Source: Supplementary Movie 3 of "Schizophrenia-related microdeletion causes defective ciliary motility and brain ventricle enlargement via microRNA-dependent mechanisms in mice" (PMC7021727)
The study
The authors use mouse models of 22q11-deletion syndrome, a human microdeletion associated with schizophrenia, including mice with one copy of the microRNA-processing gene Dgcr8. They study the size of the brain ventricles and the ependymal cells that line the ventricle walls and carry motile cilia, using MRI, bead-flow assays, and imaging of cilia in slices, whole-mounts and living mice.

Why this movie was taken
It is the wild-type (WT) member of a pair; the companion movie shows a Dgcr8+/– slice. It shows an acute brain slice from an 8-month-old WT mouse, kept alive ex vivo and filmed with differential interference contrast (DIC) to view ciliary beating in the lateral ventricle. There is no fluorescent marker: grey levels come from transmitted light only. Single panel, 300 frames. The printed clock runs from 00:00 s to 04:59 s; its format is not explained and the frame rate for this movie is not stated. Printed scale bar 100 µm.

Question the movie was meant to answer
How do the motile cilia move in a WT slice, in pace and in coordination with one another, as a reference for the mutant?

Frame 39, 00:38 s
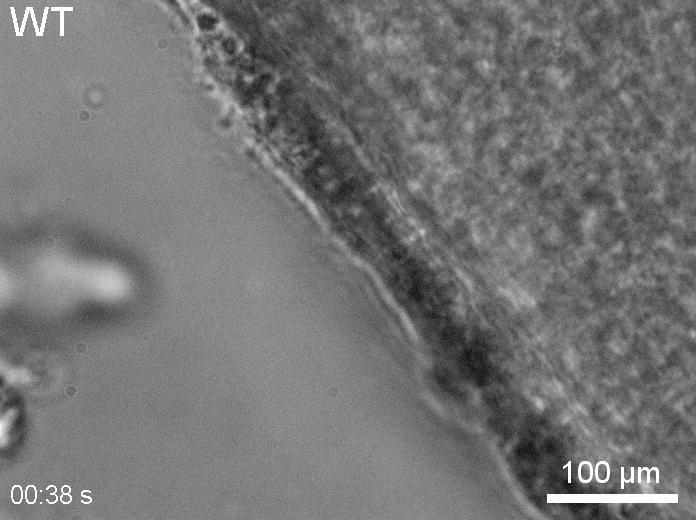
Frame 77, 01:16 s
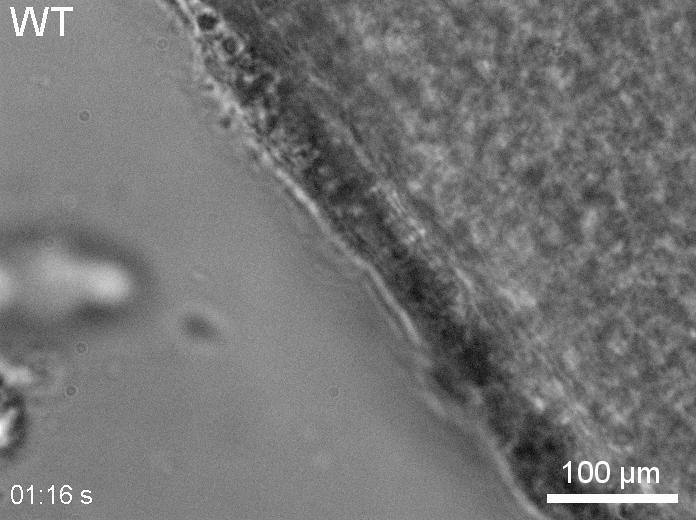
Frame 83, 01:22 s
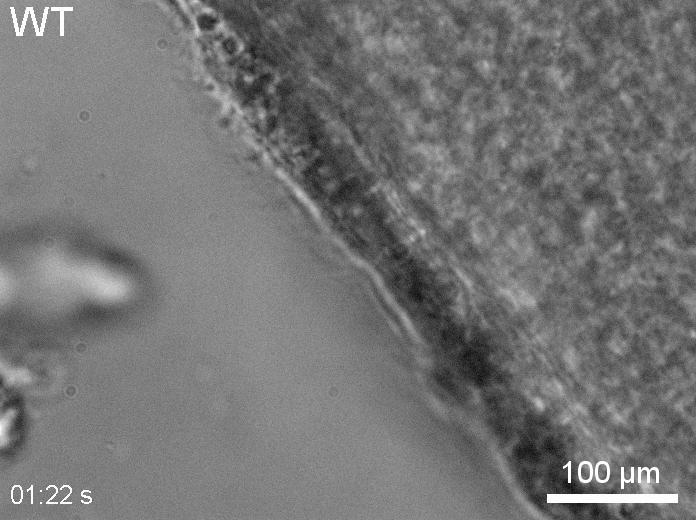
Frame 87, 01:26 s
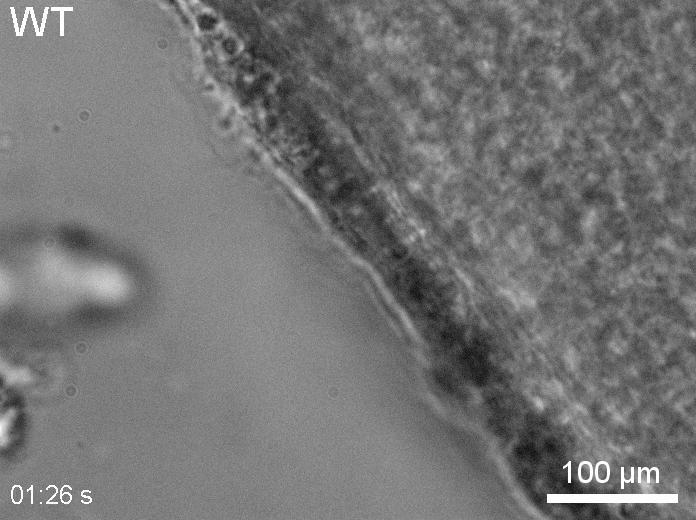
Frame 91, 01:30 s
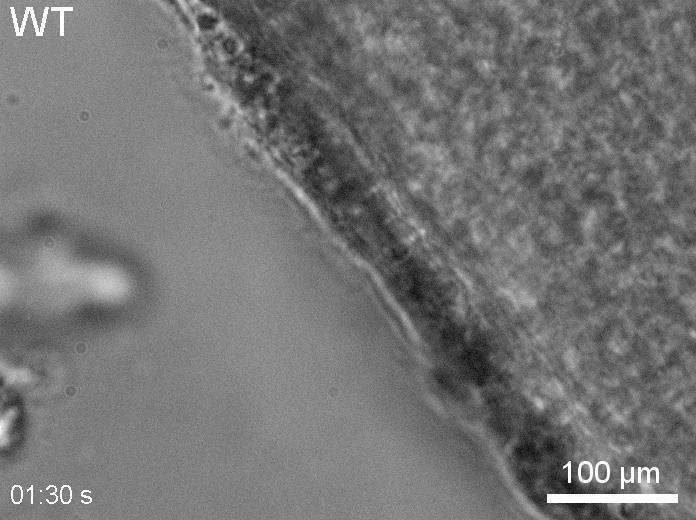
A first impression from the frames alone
Tracers travel further per apparent beat than a cilium could push them, so the fringe rhythm is probably aliased. The notes give a fringe rhythm of about 2-4 frames per cycle. In the same frames, tracers 30-60 µm off the wall step about 23 µm per frame, and one fragment about 100 µm in one frame. If the rhythm were the true beat, fluid well beyond the cilia would advance roughly 46 µm or more per beat, and 200 µm or more in the fastest case. Ependymal cilia are about 10 µm long (established), so one stroke sweeps a tip only about 20 µm at most, and fluid further out should move less than the tip. This comparison needs no frame rate. Either several true beats fit into each frame and the rhythm is an alias, or the cilia are not the main driver of this flow. The first case undercuts the earlier inference, made from the visible rhythm, that the clock is not in whole seconds. It also means the WT cadence cannot serve as a pace reference. If many beats fit into each frame, the 15-20% cadence drift noted at two sites could reflect a change of only about a percent in true frequency, and beating would have to be very regular for a rhythm to survive.

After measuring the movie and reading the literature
Cilia rhythm in this movie is probably undersampled
In this one wild-type movie, particles beside the ventricle wall mostly move further per apparent cilia beat than one ciliary stroke could push them, so, if the printed scale bar is right, the flicker of the cilia is probably a sampling artefact and not their true beat rate.

The cilia on this wild-type ventricle wall seem to flicker every two to three frames. Is that flicker their beat? Fluid offers a test, because cilia should not push fluid further per beat than their own stroke. The test cannot be finished here: there is no frame rate, no way to check the scale bar and no slice with stopped cilia. Aliasing is inferred, not seen.

What is seen holds up. A rhythm of 2.1-3.1 frames per cycle is present at 16 of 23 positions along the wall, and above all 60 off-wall controls; the other seven show none. No frames are repeated. Particles 60-125 µm off the upstream wall move about 23-30 µm per frame. One fragment steps 100, 58, 44 and 38 µm. Shuffling the frames yields no tracks in ten runs. One mutant-slice tracer also takes large near-wall steps.

The paper's own kymograph shows an excursion of at most about 27 µm. At the printed scale, 18-20 of 24 tracks advance further than that per apparent beat. The paper's linescans give a wild-type median near 29 Hz. I therefore think the rhythm is aliased, at about 80%. The fast fragment is scarcely smeared, so exposures look short, which would let a false rhythm stay visible.

Several results hold me back. If the bar were 2.36 times too long, only 2-5 of 24 tracks would conflict. Published frequencies reach down to a few hertz. A folded harmonic appears at one patch but not at its neighbour. One object beside the wall hardly moves. An outside flow is less likely, since speed falls away from the wall, but speed also falls along it, as a jet's would.

The number of beats per frame is unknown: about one from typical steps, about four from a single fast one. The 15-17% cadence drift at two sites would be about 4% in true frequency for one extra beat per frame, less for more, and of unknown sign. The clock is probably a frame counter, since Movie 7's also adds one 'second' per frame although it was sampled at 90-120 Hz.

The paper takes no rate from this movie, so its frequencies are untouched. Whether sampling affects its wild-type/mutant contrast is untested. That slow filming falsifies ependymal beat rate is already published (PMC9178357). What remains is a caution about one movie.

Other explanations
1. The rhythm is the true beat and something other than cilia (bath flow, a jet) drives the tracers: about 0.1. Against: within these 24 tracks log speed falls with distance off the wall (-0.76 per 100 µm, track-bootstrap 95% -1.08 to -0.39) after allowing for position along it, and ethanol-treated whole-mounts had no bead flow (paper). For: speed also falls along the wall (-0.29 per 100 µm, -0.39 to -0.20), as from a jet, and no stopped-cilia slice exists.
2. The rhythm is the true beat and the scale bar is too long: about 0.1. For: 2.36-fold would bring all but 2-5 of 24 tracks within one stroke. Against: the fast fragment (43 µm/frame even then) would still exceed it, as would 7-36 of 137 linked steps.
3. Compression, flicker or duplicated frames: below 0.01.
4. Tracer mis-linking: below 0.01; shuffled frames give 0 tracks in 10 runs.

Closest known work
PMC9178357 (opened by passages) is the nearest: mouse airway and ependymal cilia filmed above 600 fps, down-sampled to 30-300 fps; ependymal CBF 22 Hz at room temperature and 34 Hz at 37°C; 30 and 60 fps underestimate it; at least 150 fps advised. Same: under-sampling falsifies ependymal beat rate. Different, and all that is left as new: using tracer advance per apparent beat to expose a likely alias in this one published movie.
PMC3555703 (abstract only): high-speed CBF in rat ependymal slices. PMC5510807 (abstract only): beads plus beat in airway cells, not about aliasing. PMC7021727 (source, opened): supplies CBF, stroke and bead speed but does not apply them to this movie.

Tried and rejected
Repeated frames: none. Rhythm away from the wall: absent in 60 controls. Linker null: 0 tracks in 10 shuffles. Nyquist-crossing test: inconclusive. Harmonics to fix the alias order: cannot, and the folding failed at (205,70). Predicting WT and mutant apparent rates at 7-30 fps: no discrimination at 25 fps or below. Movie 1 bead speed as calibration: dropped because it disagreed with the paper. The 696x520 frame matches, from memory, the paper's Rolera-XR bead camera, limited to about 30 fps; a lead only.

